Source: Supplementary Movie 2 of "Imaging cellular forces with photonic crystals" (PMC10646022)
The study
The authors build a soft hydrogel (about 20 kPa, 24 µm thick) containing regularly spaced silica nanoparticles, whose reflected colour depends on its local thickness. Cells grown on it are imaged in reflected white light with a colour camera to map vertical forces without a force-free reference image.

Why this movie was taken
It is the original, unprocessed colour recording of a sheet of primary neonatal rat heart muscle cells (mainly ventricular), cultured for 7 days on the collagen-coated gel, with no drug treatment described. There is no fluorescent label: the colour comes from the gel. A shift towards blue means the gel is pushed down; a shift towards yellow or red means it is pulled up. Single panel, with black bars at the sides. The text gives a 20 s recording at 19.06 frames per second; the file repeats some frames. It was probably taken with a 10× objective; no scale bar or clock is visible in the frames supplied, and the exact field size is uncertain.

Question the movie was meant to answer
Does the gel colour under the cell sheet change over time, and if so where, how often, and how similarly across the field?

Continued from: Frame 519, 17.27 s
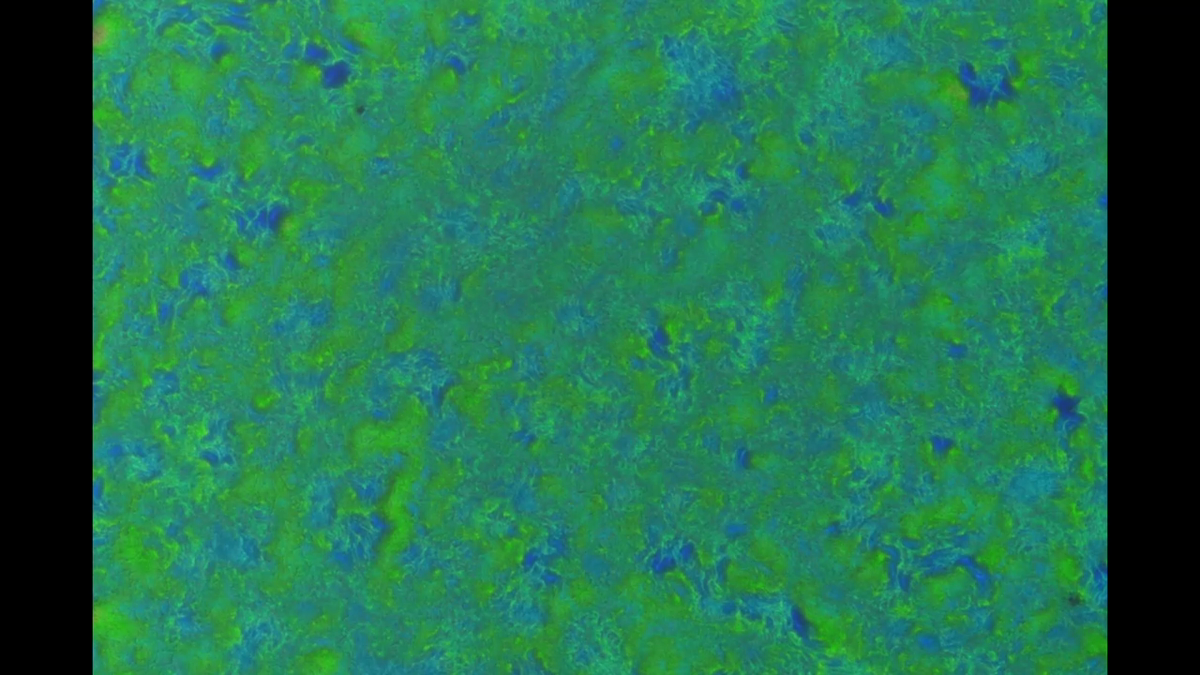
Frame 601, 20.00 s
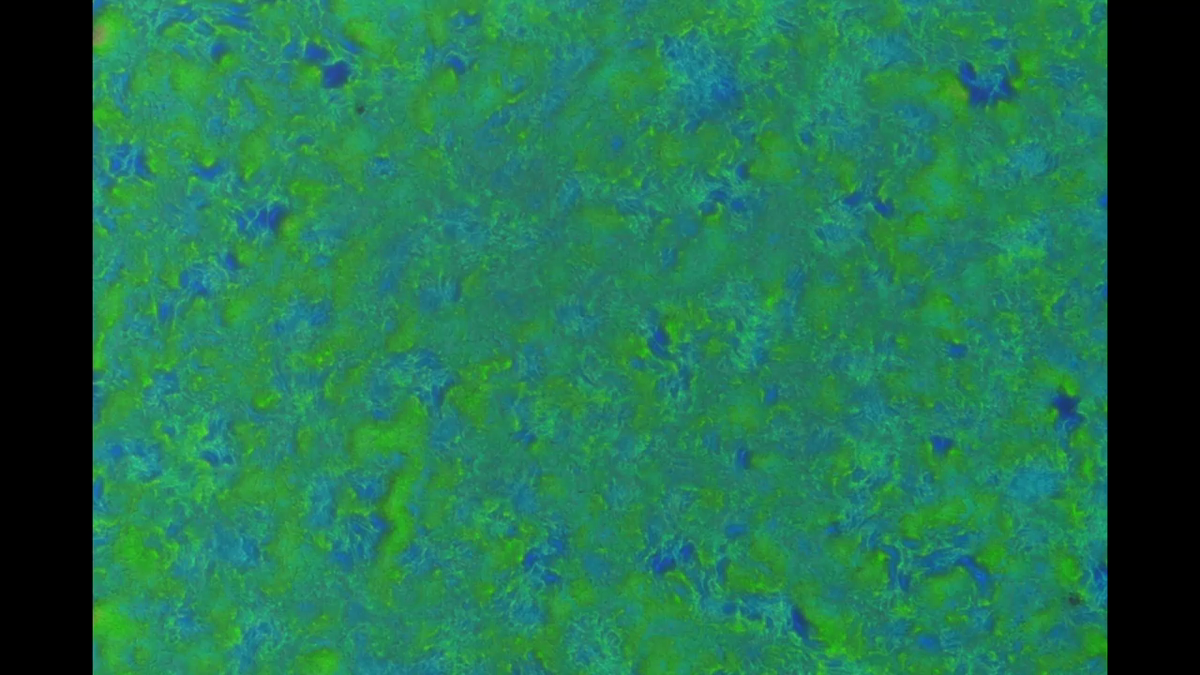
The sheet completes six more beats and ends near its low-load state, its mechanical behaviour essentially unchanged after 20 s. In the last beat the cells are near rest at 19.53 s, about a third of the way into contraction at 19.60 s and fully loading the upper centre and right side by 19.73 s. They hold until at least 19.87 s, shed most of the load by 19.93 s and are close to rest at 20.00 s. This is the 44th beat of the recording, and the average interval is 0.454 s.

Such repeatability suggests that automatic firing, calcium handling and energy supply are all keeping pace, although none is measured. Plateau load differs by no more than about 1% between successive quarters of the recording, and the resting level does not drift.

Fine, wispy relief on the right fades during the hold and returns with release. Active tension probably smooths small folds in the gel or sheet that reappear as myosin detaches; a shift in the gel's reflection could also hide them. The deep pits persist throughout, so they are not produced by each beat.

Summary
Each contraction of this heart-cell sheet probably starts with a spontaneous action potential passed through gap junctions. Calcium then lets myosin pull on actin, and adhesions carry the force to the gel, pressing it down at some sites and lifting it at others. The sheet is already about a quarter loaded at 0.00 s, near its plateau by 0.13 s, holds until 0.27 s, sheds more than half of the load by 0.33 s and is at rest by about 0.40 s. As calcium is probably cleared and myosin detaches, the gel recoils.

The sheet makes 44 beats in 20 s, one every 0.454 s (2.2 per second), with no pause or extra beat and no timing error larger than a camera exposure. That is close to the 129 beats per minute reported for confluent neonatal rat heart cells (PMC3440323). Plateau load stays within about 1% from one quarter of the recording to the next, and the resting states at 0.47, 3.67, 14.00 and 20.00 s nearly match, so neither fatigue nor rising resting tension is visible. Small deep pits persist throughout.

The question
Yes, the gel under the sheet changes rhythmically, and the movie answers "how often" clearly: about every 0.45 s. It answers "where" fairly clearly. Beating sites cover most of the field, with similar shares shifting toward compression and toward lift; about a quarter hardly changes. The strongest compression recurs in the upper centre, near the lower right edge and toward the lower left, while neighbouring patches lift and the deep pits barely change (compare 0.47 with 0.20 s, and 19.53 with 19.73–19.87 s).

All regions share one rhythm, but strength and direction differ between neighbours and timing is not quite equal. Cells near the lower edge load and release about 15–30 ms before those near the upper edge, in all 44 beats (see 10.33 and 17.13 s). This is shorter than one exposure but repeats so regularly that it can be resolved. It suggests that excitation enters from the lower side, left of centre. The source itself is not seen, and absolute force needs calibration.

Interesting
1. Cells bear load for about 60% of each cycle, with abrupt loading and release. This could reflect prolonged calcium entry or slow myosin detachment. I am fairly sure of the timing but unsure of the cause; limited colour response might flatten the peak. Image calcium and force together at higher speed, then slow SERCA or shorten the action potential.

2. Deep pits persist while some of their raised flanks move with the beat. Steady pull from non-muscle cells or resting tension could maintain them, as could uneven gel. Persistence is clear, the cause is not, and very deep pits may hide small changes. Block myosin, remove the cells, and stain for fibroblasts and adhesions.

3. The lower cells lead the upper ones in every beat. If the field is about a millimetre tall, a wave would be moving at only a few centimetres per second, slower than the 19 cm/s measured in neonatal rat ventricular monolayers (PMC5431527). Poor coupling or non-muscle cells could slow it. Line-by-line camera readout could also add a delay, but the order runs the other way in the authors' drug-treated sheet and the front here is curved, so a fixed scan probably does not explain it all. I am confident of the order and only moderately confident that it is conduction. Map voltage at high speed, rotate the camera, and block gap junctions.

